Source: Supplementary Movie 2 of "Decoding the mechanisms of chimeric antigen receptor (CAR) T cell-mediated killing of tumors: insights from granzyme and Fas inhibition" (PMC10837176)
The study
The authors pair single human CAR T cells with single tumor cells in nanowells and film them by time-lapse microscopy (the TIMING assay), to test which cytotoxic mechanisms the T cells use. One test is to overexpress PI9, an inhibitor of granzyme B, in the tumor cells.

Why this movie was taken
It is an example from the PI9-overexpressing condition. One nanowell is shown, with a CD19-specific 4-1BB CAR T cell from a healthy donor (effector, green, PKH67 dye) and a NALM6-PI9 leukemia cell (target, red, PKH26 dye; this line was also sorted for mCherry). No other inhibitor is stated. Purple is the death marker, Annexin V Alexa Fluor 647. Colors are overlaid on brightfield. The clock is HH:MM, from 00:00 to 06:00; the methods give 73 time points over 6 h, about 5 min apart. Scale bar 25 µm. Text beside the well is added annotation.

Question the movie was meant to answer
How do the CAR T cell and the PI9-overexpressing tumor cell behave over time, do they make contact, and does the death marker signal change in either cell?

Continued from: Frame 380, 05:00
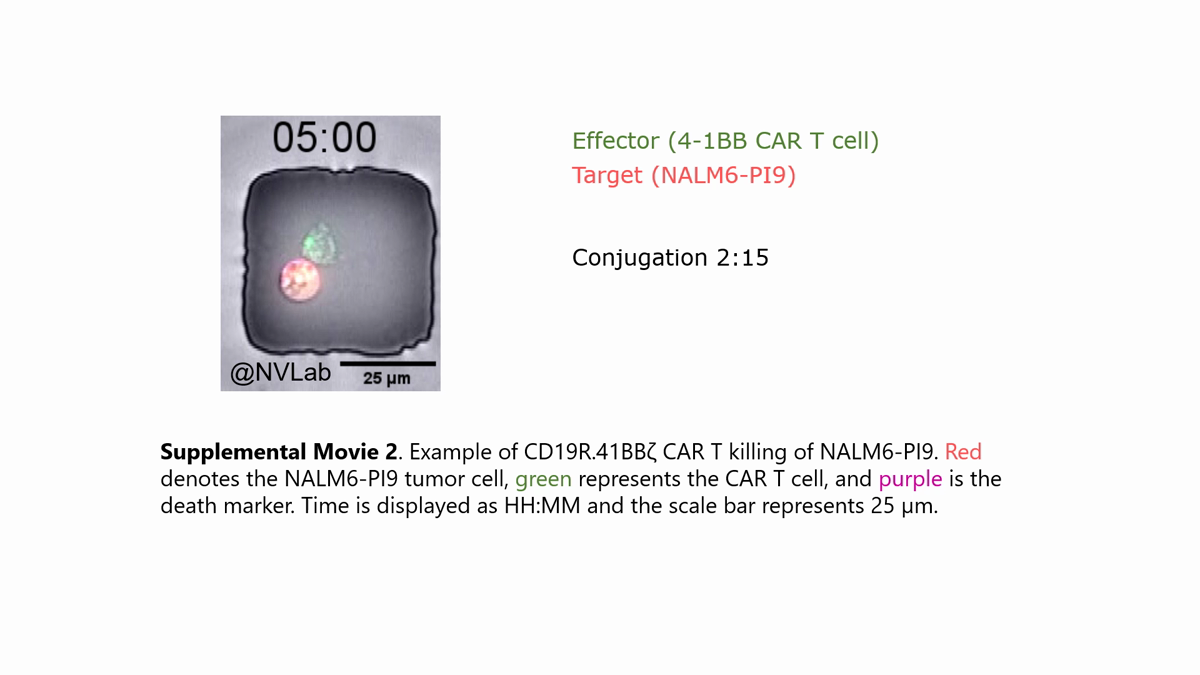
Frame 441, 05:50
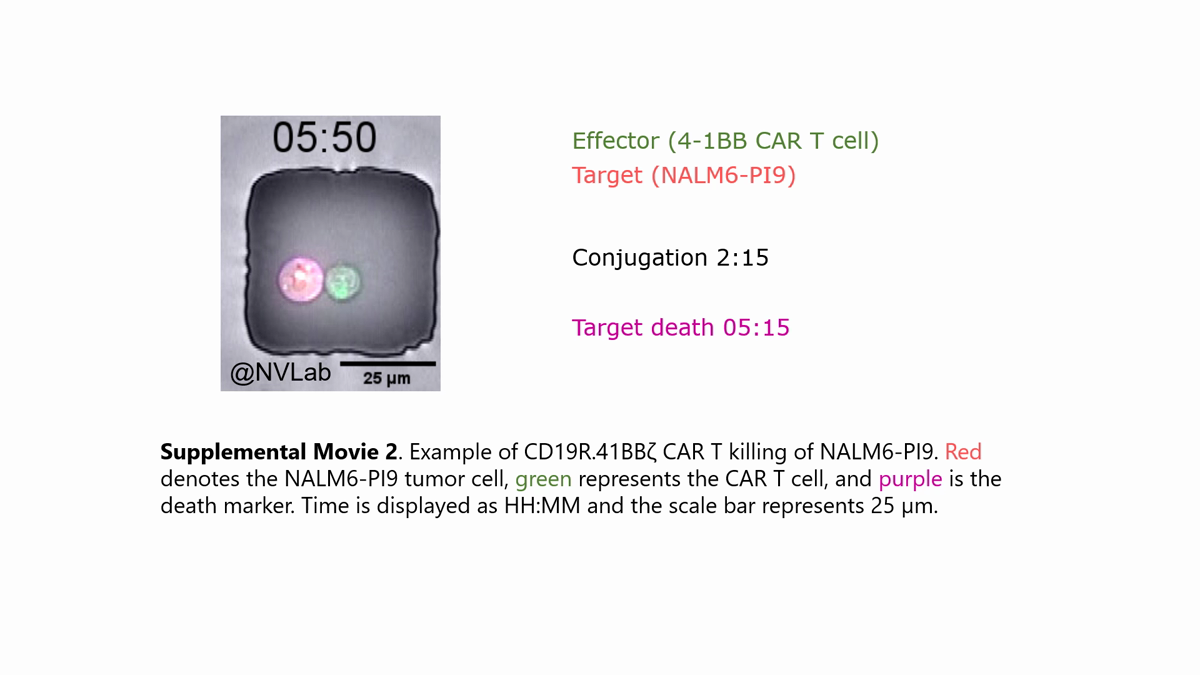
The leukemia cell's death is now clear: Annexin V around the NALM6-PI9 rim climbs steeply from about 05:10 and is strongest at 05:50, when it encircles the cell, so the earlier patchy phosphatidylserine exposure is spreading and intensifying. The annotated death at 05:15, three hours after conjugation, falls at this acceleration and probably marks a signal threshold in a process that began earlier, as the blebbing and faint early tint suggested. The target stays round and granular. It also widens again, from about 10.3 to 11.4 µm, back to its size before blebbing, which could be early swelling as volume control fails, although the brighter Annexin V rim may exaggerate it. PI9 did not prevent this death, but a single cell cannot say whether it slowed it or whether Fas, other granzymes or residual granzyme B did the killing.

The CAR T cell stays at the dying cell, sliding about a quarter-turn around a nearly stationary target by 05:35, briefly drawing out a tail at 05:25, then rounding up by 05:50. Persistent CD19 or adhesion bonds probably delay its release. It shows no clear Annexin V, so the killer appears to survive.

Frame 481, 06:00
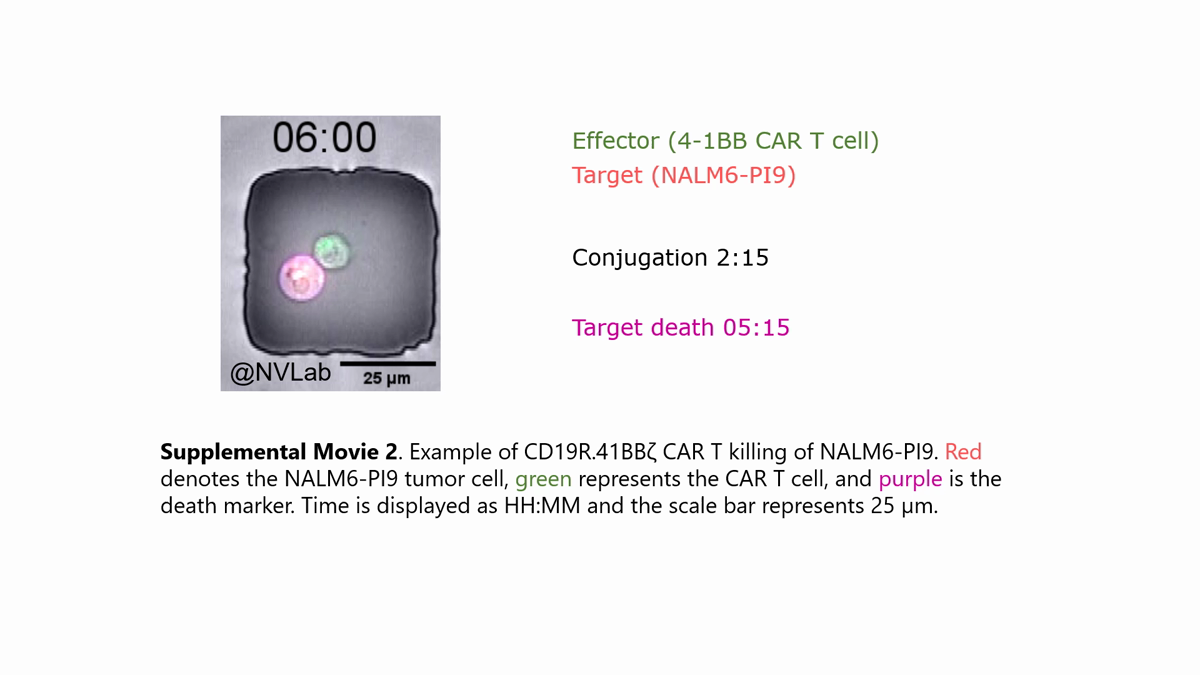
The CAR T cell is still attached to the dying leukemia cell as the movie ends, 45 minutes after the annotated death. It reverses its slide and goes back an eighth of a turn or so around a nearly stationary target, about 9 µm in ten minutes, while staying rounded and in apparent contact. Its PKH67-bright patch changes sides, so the T cell is probably turning or rearranging its membrane as it slides on residual adhesion or CAR–CD19 bonds. It shows no clear Annexin V, so it appears to survive, but the movie does not show it free itself to seek another target.

The NALM6-PI9 cell keeps its granular interior, and its Annexin V rim is slightly brighter still, so phosphatidylserine exposure is sustained and has not yet levelled off. It holds at about 11.4 µm across, without rupture, so the regained size persists but does not progress to clear swelling. Overall, this T cell killed despite PI9 after prolonged, mobile contact; whether PI9 slowed killing, and which pathway overcame it, requires populations of control cells and selective inhibitors.

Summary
A CD19-specific CAR T cell must touch its target before its CAR can signal, so killing here had two stages: search and attack. From 00:00 to about 02:05 the T cell patrolled the well, polarizing, rounding and reversing, with bursts of 5–6 µm/min that crossed the well in five minutes (00:55–01:05 and 01:45–01:50). It came close to the NALM6-PI9 cell three times (about 00:25, 00:50 and 01:20–01:35) without forming a lasting contact. At 02:15 its front met the target, and by 02:20–02:30 it had lost its tail and rounded against it, probably as CAR–CD19 binding started a synapse. From about 02:50 the pair moved and pivoted together, the target swinging 16–20 µm around the T cell at 03:00 and 03:30, so the contact was durable but mobile. The target blebbed at 03:50–03:55 and was smaller and granular at 04:00, probably early apoptosis. Annexin V was a faint tint at its rim by about 04:20, clearer by 05:00, rose steeply from 05:10 and was strong by 05:50, reporting exposed phosphatidylserine. The T cell remained attached at 06:00, apparently alive.

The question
The movie answers the descriptive question clearly. The CAR T cell migrates actively, while the tumor cell barely moves until contact. Lasting contact begins at 02:15 and is plain at 02:30. Annexin V is absent from both cells at 00:00, 01:05 and 02:30, is visible on the target at 05:00, and is strong at 06:00; the annotated death is at 05:15, three hours after conjugation. The T cell shows no clear Annexin V throughout. Exact onset is less certain because the target's PKH26/mCherry overlaps the early signal. PI9 did not prevent this death. The study's companion example with parental NALM6 (Supplementary Movie 1) also shows annotated death three hours after conjugation (00:35 to 03:35), so this pair of examples gives no hint of slowing; but one well each cannot settle whether PI9 slowed killing or which pathway killed.

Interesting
First, the T cell passed close to its target repeatedly before conjugating. Contact may be limited by chance, or brief touches may fall below the CAR's signalling threshold. The near passes are fairly certain; actual touching is not, and the first was probably at a different height. Faster imaging with a calcium reporter, against CD19-negative targets, would separate these.

Second, the conjugate moved, and the T cell apparently dragged and pivoted the target. This suggests a kinapse-like contact, which could spread or weaken granule delivery. The pivoting is clear, but its mechanism is a guess. The T cell also keeps shifting around its target in the parental example, so this need not be an effect of PI9. Actin and granule imaging, with LFA-1 blockade or myosin inhibition, would test it.

Third, the target blebbed about half an hour or less before the first Annexin V tint and about 85 minutes before the annotated death, yet the T cell was still attached 45 minutes after that annotation. In the parental example the T cell had let go by about 02:55, before Annexin V was clear. In other work, caspase activity in the target signals detachment, and failed killing prolongs contact (PMC6470706), so weak caspase activity under PI9 might delay release. I am moderately sure of the order, but not of the link to detachment, which rests on one cell pair per condition. A target caspase-3 reporter, comparing many parental and PI9 cells with and without Fas blockade, would test both.

